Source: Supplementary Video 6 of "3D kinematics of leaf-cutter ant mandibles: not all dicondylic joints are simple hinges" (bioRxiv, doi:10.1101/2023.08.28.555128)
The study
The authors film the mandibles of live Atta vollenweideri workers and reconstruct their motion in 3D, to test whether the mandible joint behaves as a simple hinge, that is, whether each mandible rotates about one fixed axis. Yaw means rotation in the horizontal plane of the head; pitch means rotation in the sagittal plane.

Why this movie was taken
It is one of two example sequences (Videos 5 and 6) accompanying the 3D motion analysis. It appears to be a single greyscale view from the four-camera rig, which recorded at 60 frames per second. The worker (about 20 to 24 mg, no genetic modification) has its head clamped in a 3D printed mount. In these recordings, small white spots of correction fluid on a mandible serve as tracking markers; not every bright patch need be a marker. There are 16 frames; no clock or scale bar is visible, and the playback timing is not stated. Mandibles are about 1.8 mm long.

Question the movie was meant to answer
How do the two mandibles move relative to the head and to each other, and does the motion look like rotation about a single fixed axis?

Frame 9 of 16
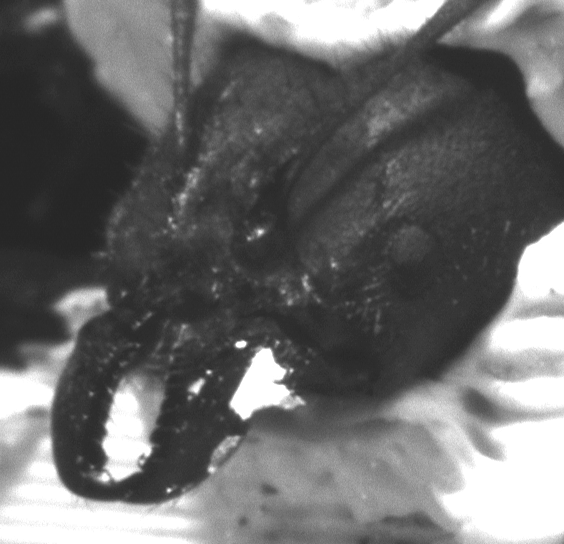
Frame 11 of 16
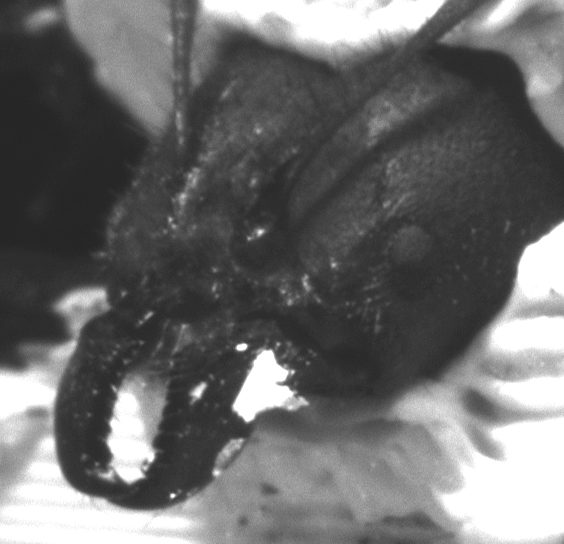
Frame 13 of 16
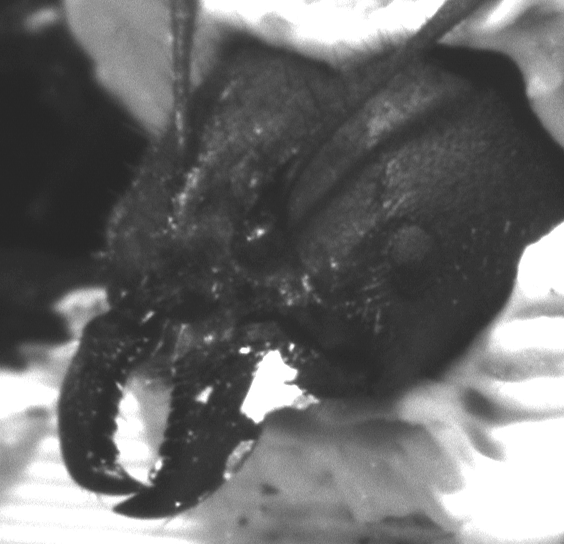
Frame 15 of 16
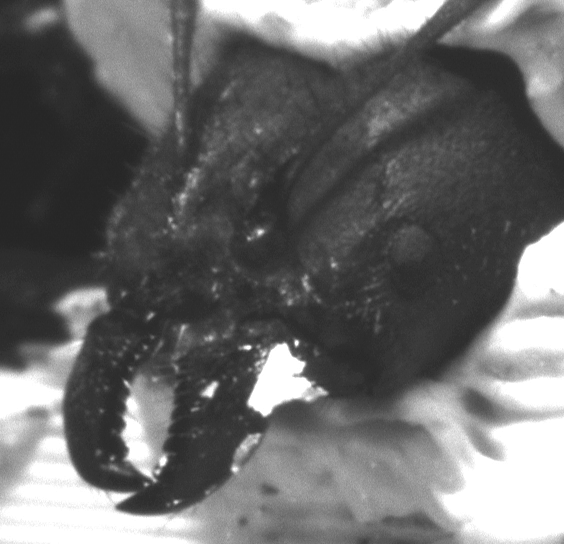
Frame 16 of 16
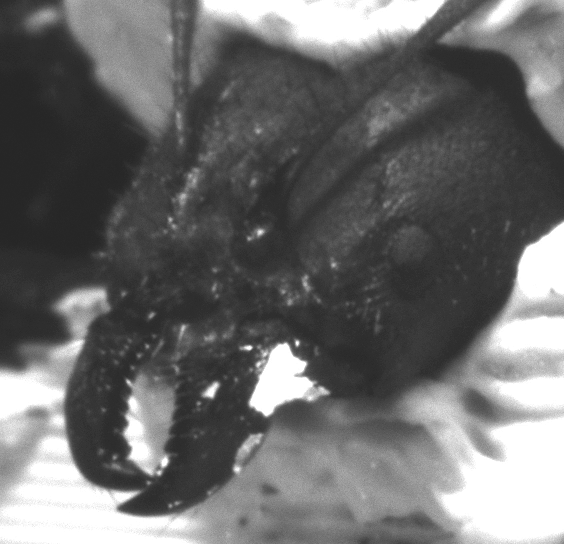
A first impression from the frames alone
The marked part of the near blade appears to shorten in projection when the headward jump occurs. Seen (approximate, read by eye from the close-ups): the distance from the base patch to the lower end of the outer-edge patch stays nearly constant in frames 1 to 12. It then falls by a few percent across frames 13 to 14 and stays shorter to frame 16. Triangular patch to outer-edge patch shows a smaller fall in the same direction. Inference: a rigid blade that only slid in its socket parallel to the image, or only turned in the image plane, would keep its marker spacing. Foreshortening therefore points to out-of-plane rotation (pitch or roll) during the jump, and it addresses the slide-versus-rotation ambiguity left open in the notes. A plateau followed by a step is also hard to get from one fixed axis, because spacing should then vary smoothly with yaw. Caveat: the base patch becomes thinner in the same frames, so partial covering could shift its apparent centre.

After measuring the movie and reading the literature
Jaw snap-back: mostly a sliding bright spot
In the one jump filmed, when a clamped leaf-cutter ant's jaw springs towards its head, the apparent 4 percent shortening between two bright spots comes mostly from a spot that shifts over the blade, probably a reflection, while the other marks change by only 1 to 3 percent and mostly lengthen.

What I could not test comes first. This is one jump, in one ant, seen by one camera. I did not have the 3D coordinates, so pitch, roll and sliding cannot be told apart from the movie alone, and I opened only Figure 4 of the four figures.

A clamped leaf-cutter ant moves one marked mandible across the other, and between frames 13 and 14 the near blade jumps towards the head. The first reader saw the distance from a bright base spot to the outer-edge patch shorten then, and read it as out-of-plane rotation.

The step is there: 110-112 px through frame 13, 105.6-105.9 px afterwards. But the base spot does not ride on the blade. Predicted from seven other features it misses by 4.4 px at the jump, where the features predict one another to 0.1-0.7 px, and by up to 8 px later. It also loses half its area. In Video 5, without a jump, it shifts 8 px over the blade, though real features there miss by up to 2.8 px. It is probably a reflection. Against that, it follows the blade to 1.5 px until frame 11, and a real spot lying off the plane of the others was not ruled out.

The other marks do not show general shortening: 13 of 18 pairs lengthen. Ten of 18 changes fall within the spread of neighbouring yaw steps, and only one, triangle to edge patch, exceeds it by more than 0.2 px. That drop is 0.66 px, or 0.9%, and could be partly tracking bias from backdrop in the edge window and new bright dots beside the triangle.

A step beyond yaw is nevertheless clear in this event. The blade moves 6.6 px headward, the far mandible and head do not jump, and the image rotation expected from yaw, -1.6 degrees, is absent.

The paper supplies the missing dimension. Figure 4b uses this movie and plots its three markers in 3D, with a gap and upward step before three last points; a supplementary animation appears to replay it. The authors report yaw with pitch at overlap, a nearly fixed joint centre, and spring-back when the other mandible is no longer on top. A partial return from pitch fits; its cause in this event is untested.

After the jump the blade lies within 0.8 px of a Video 5 position but about 4 degrees rotated, with 1.3 px residual, a single comparison. The reading of out-of-plane rotation survives on the paper's 3D tracks; the spacing evidence offered for it mostly does not.

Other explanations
A. Slide in the socket parallel to the image: about 10%. It would leave spacing constant; the 0.8 px excess in 1 of 18 pairs is weak evidence against it. The stronger evidence is the paper's marker-to-joint distance SD of 0.006-0.008 mm. Slide plus some rotation is not excluded here.
B. Single-axis yaw only: explains 10 of 18 pair changes within spread, but not the 6.6 px headward shift or the missing rotation; under 5%.
C. Partial covering of a painted base patch, as the first reader warned, or a real patch off the plane of the others: together about 20%. The progressive shift in Video 5 and the absence of a visible covering edge count against covering; the off-plane case was not tested.
D. Dropped frame, head motion or brightness: rejected. Head under 0.1 px and brightness about 1%; Figure 4b timestamps fit consecutive frames at 60 fps.
E. Full return to the Video 5 free-closing pose: position agrees to about 0.8 px, but rotation differs by 4.3 deg and one axis by 4% with 1.3 px fit residual; not supported.

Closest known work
PMC10577034 (opened at search passages): published version of the source paper; same data and same conclusion, including spring-back. Nothing biological is left as new beyond it; what remains is the technical note that the base spot misleads as a marker. Odontomachus brunneus out-of-plane motion at mandible overlap (source's ref. 91; not opened, known from the source's sentence): similar motion, different ant, fast strike. PMC6304126, Mystrium snap-jaw (abstract opening only; not opened): a specialised fast snap. Highlight-driven tracking errors were not searched for.

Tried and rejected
3D pose from this single view by rigid factorisation: implausible depths (-180 to +138 px) and a weak third singular value, so not used. First Video 5 tracks were off at the top corner; retracked from Video 6 frame 14 templates. Small distal dot lost at frame 14 and dropped. Cheek and backdrop windows failed as head references; six other head windows agree to about 0.1 px. First loading and tracking attempts failed.

